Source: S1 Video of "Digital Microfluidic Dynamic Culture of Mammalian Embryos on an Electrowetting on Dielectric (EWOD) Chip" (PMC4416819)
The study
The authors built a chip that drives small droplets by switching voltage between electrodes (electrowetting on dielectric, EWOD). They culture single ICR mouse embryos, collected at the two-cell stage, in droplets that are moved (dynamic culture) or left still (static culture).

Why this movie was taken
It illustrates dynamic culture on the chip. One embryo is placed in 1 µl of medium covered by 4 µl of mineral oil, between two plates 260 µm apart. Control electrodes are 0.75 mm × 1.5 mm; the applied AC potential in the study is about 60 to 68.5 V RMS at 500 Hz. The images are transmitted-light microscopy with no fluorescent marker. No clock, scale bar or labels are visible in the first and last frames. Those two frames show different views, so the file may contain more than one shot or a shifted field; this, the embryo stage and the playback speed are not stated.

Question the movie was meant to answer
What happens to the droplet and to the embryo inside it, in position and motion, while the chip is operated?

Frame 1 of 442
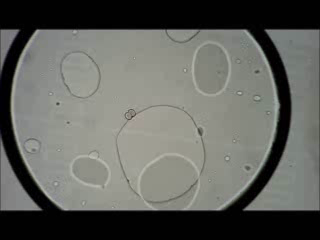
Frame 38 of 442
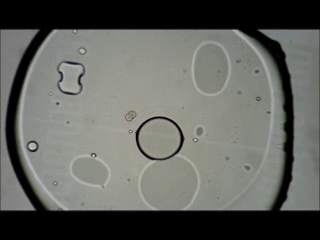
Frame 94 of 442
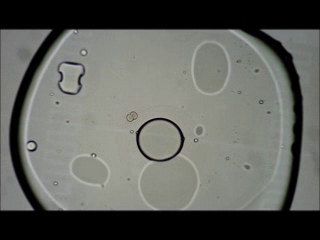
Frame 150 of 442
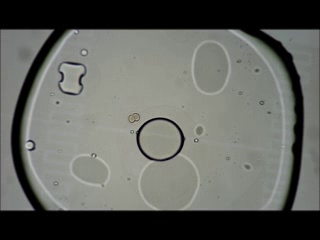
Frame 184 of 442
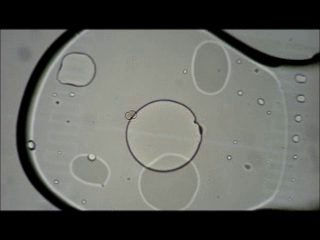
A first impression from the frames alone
The embryo keeps turning and drifting although the droplet edge has almost stalled. Frames 1 and 13 look the same and show no turn. Once the oil patches have beaded, the line joining the two blastomeres swings in one sense by about 10° between frames 38 and 94 and about 10° more by frame 150. The embryo also edges toward the beaded oil drop. The leading meniscus makes most of its advance early, so flow driven by droplet creep alone would be expected to fade, yet the turning rate stays similar. Inference: the energised droplet may contain a weak sustained circulation or a field torque (AC electrohydrodynamic flow, dielectrophoresis at the oil edge, or a vibrating contact line). If so, a parked droplet would be stirred whenever voltage is on, and 'static' would have to mean unpowered. Slow meniscus creep with near-wall shear remains the simpler alternative.

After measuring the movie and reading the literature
Embryo keeps turning inside a nearly parked droplet
In one pause of one movie, a two-cell mouse embryo kept turning steadily and drifted faster while the droplet's front edge came almost to rest; what drives this was not tested, and leftover flow from the still-retracting tail remains possible.

The decisive tests, voltage on versus off in a pinned droplet and free tracer beads, cannot be run on this movie, so the cause is untested. What is seen is narrower than the first reader's inference: one embryo, with steady turning against a stalling front in one of three holds.

That observation is sound. Oil patches bead up at frame 26 and re-spread at 176 as the droplet is pulled onward, so I infer that voltage was on between. From frame 38 to 173 the line joining the blastomeres turns clockwise by about 26° by template fitting and about 25° by shape moments. The fit recovers an artificial 10° turn, and larger static oil marks turn less than 1°; two small spots misread by up to 3° and 6°, the latter in the opposite sense. The embryo also drifts toward the oil drop. Its speed rises from 0.23 to 1.50 px per 25 frames while the front falls from 9.87 to 0.10 and the tail from 4.45 to 0.68. Turning rate follows neither. Before beading it is still, but it then abuts an oil patch edge, so this is a weak control.

The reader overlooked the tail, which still retracts at about 1 px per 25 frames at upper left, enough to carry an embryo at the speed seen late. A bead near the front stops when the front does, and no circulating tracer is visible. Slow, friction-limited spreading is known. Against passive creep, the embryo hardly translates when both edges move fastest. Sticking followed by release would repair that account, but is my inference.

In the second hold the embryo glides about 8 px beside a nearly still rim. It slows at first, as relaxing flow predicts, then levels near 4.4 px per 25 frames. Rotation could not be measured there. The third hold does not count, because its edge still advances.

I rank residual flow with release first (45%), sustained field-driven flow second (25%) and sliding along an oil interface third (18%). Direct electric torque is unlikely in conductive medium at 500 Hz; the nearest opened paper notes both the weak inner field and strong electrohydrodynamic effects at low frequency.

The source paper reports carriage during moves and calls the embryo stopped at the interface. It plots nothing during holds. Its panel labelled before voltage shows the beaded state. Its static control had no potential, so the worry about the word 'static' does not touch its comparison.

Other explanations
1) Sustained field-driven flow (contact-line vibration streaming or other AC electrohydrodynamic flow), about 25%. FOR: turning does not fade in hold 1; speed plateau in hold 2 beside an almost still rim; near-zero turning before beading. AGAINST: no circulating tracer; the front bead stops; hold 2 speed first decays; baseline short and possibly pinned; no voltage or frequency variation.
2) Gravity, tilt or capillary sliding along an oil interface, about 18%. FOR: drift in hold 1 is toward the oil drop and accelerates; hold 2 glide is along the rim; bead 33 moves toward the tail rim, against the rim's own motion. AGAINST: does not by itself give steady in-plane turning.
3) Dielectrophoresis or electric torque on the embryo, about 5%. FOR: drift is toward the oil drop. AGAINST: conductive medium screens a 500 Hz field (established physics; PMC9661862 reports a weak field inside water droplets at low frequency).
4) Stage drift, plate slip, duplicate frames or fitting error, about 3%; a mixture or something else, about 4%. Two angle methods, static controls and a synthetic turn exclude artefact as the main cause.

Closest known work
PMC9661862 (opened) is nearest on mechanism: particles and yeast in water-in-oil droplets over AC electrodes, noting strong electrohydrodynamic effects at raised voltage and low frequency although the inner field is weak. Differs: much less conductive water, no embryo, no parked electrowetting droplet.
PMC4416819 (source, opened): same movie; reports carriage in moves only.
PMC8304737 (opened): single cells spin in droplets because of internal flow and stay still in an undisturbed droplet. Differs: channel flow, no electrowetting.
PMC5770462 (opened): slow overdamped spreading after electrowetting, limited by contact-line friction; no particle inside.
PMC10136516 (opened): bovine embryos on an electrowetting chip; no turning in holds in the passages read.
Left as new: only the measured case, one mammalian embryo turning and drifting during a hold. Internal circulation under AC electrowetting is something I recall from memory, not found in these searches.

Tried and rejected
Tests needed but not possible here: voltage on versus off in the same pinned droplet, voltage and frequency steps, suspended tracer beads, another embryo.
Colour segmentation was unusable. Rotation of round beads is meaningless. Stage drift and duplicate frames were rejected as causes. Hold 3 was rejected as a repeat. Hold 2 rotation was not measured because the rim shadow hides a lobe. In hold 2 a top-rim template shifts 3.5 px along x late, which may be kinks sliding along the rim or fit slippage on a smooth edge; rim position itself changes <1 px, so 'still rim' refers to position normal to the edge. Fixed-dot velocity noise in hold 2 is up to 0.9 px/25 frames. A flow model could not be closed because the droplet's top and bottom lie outside the frame. Literature searches were not exhaustive.

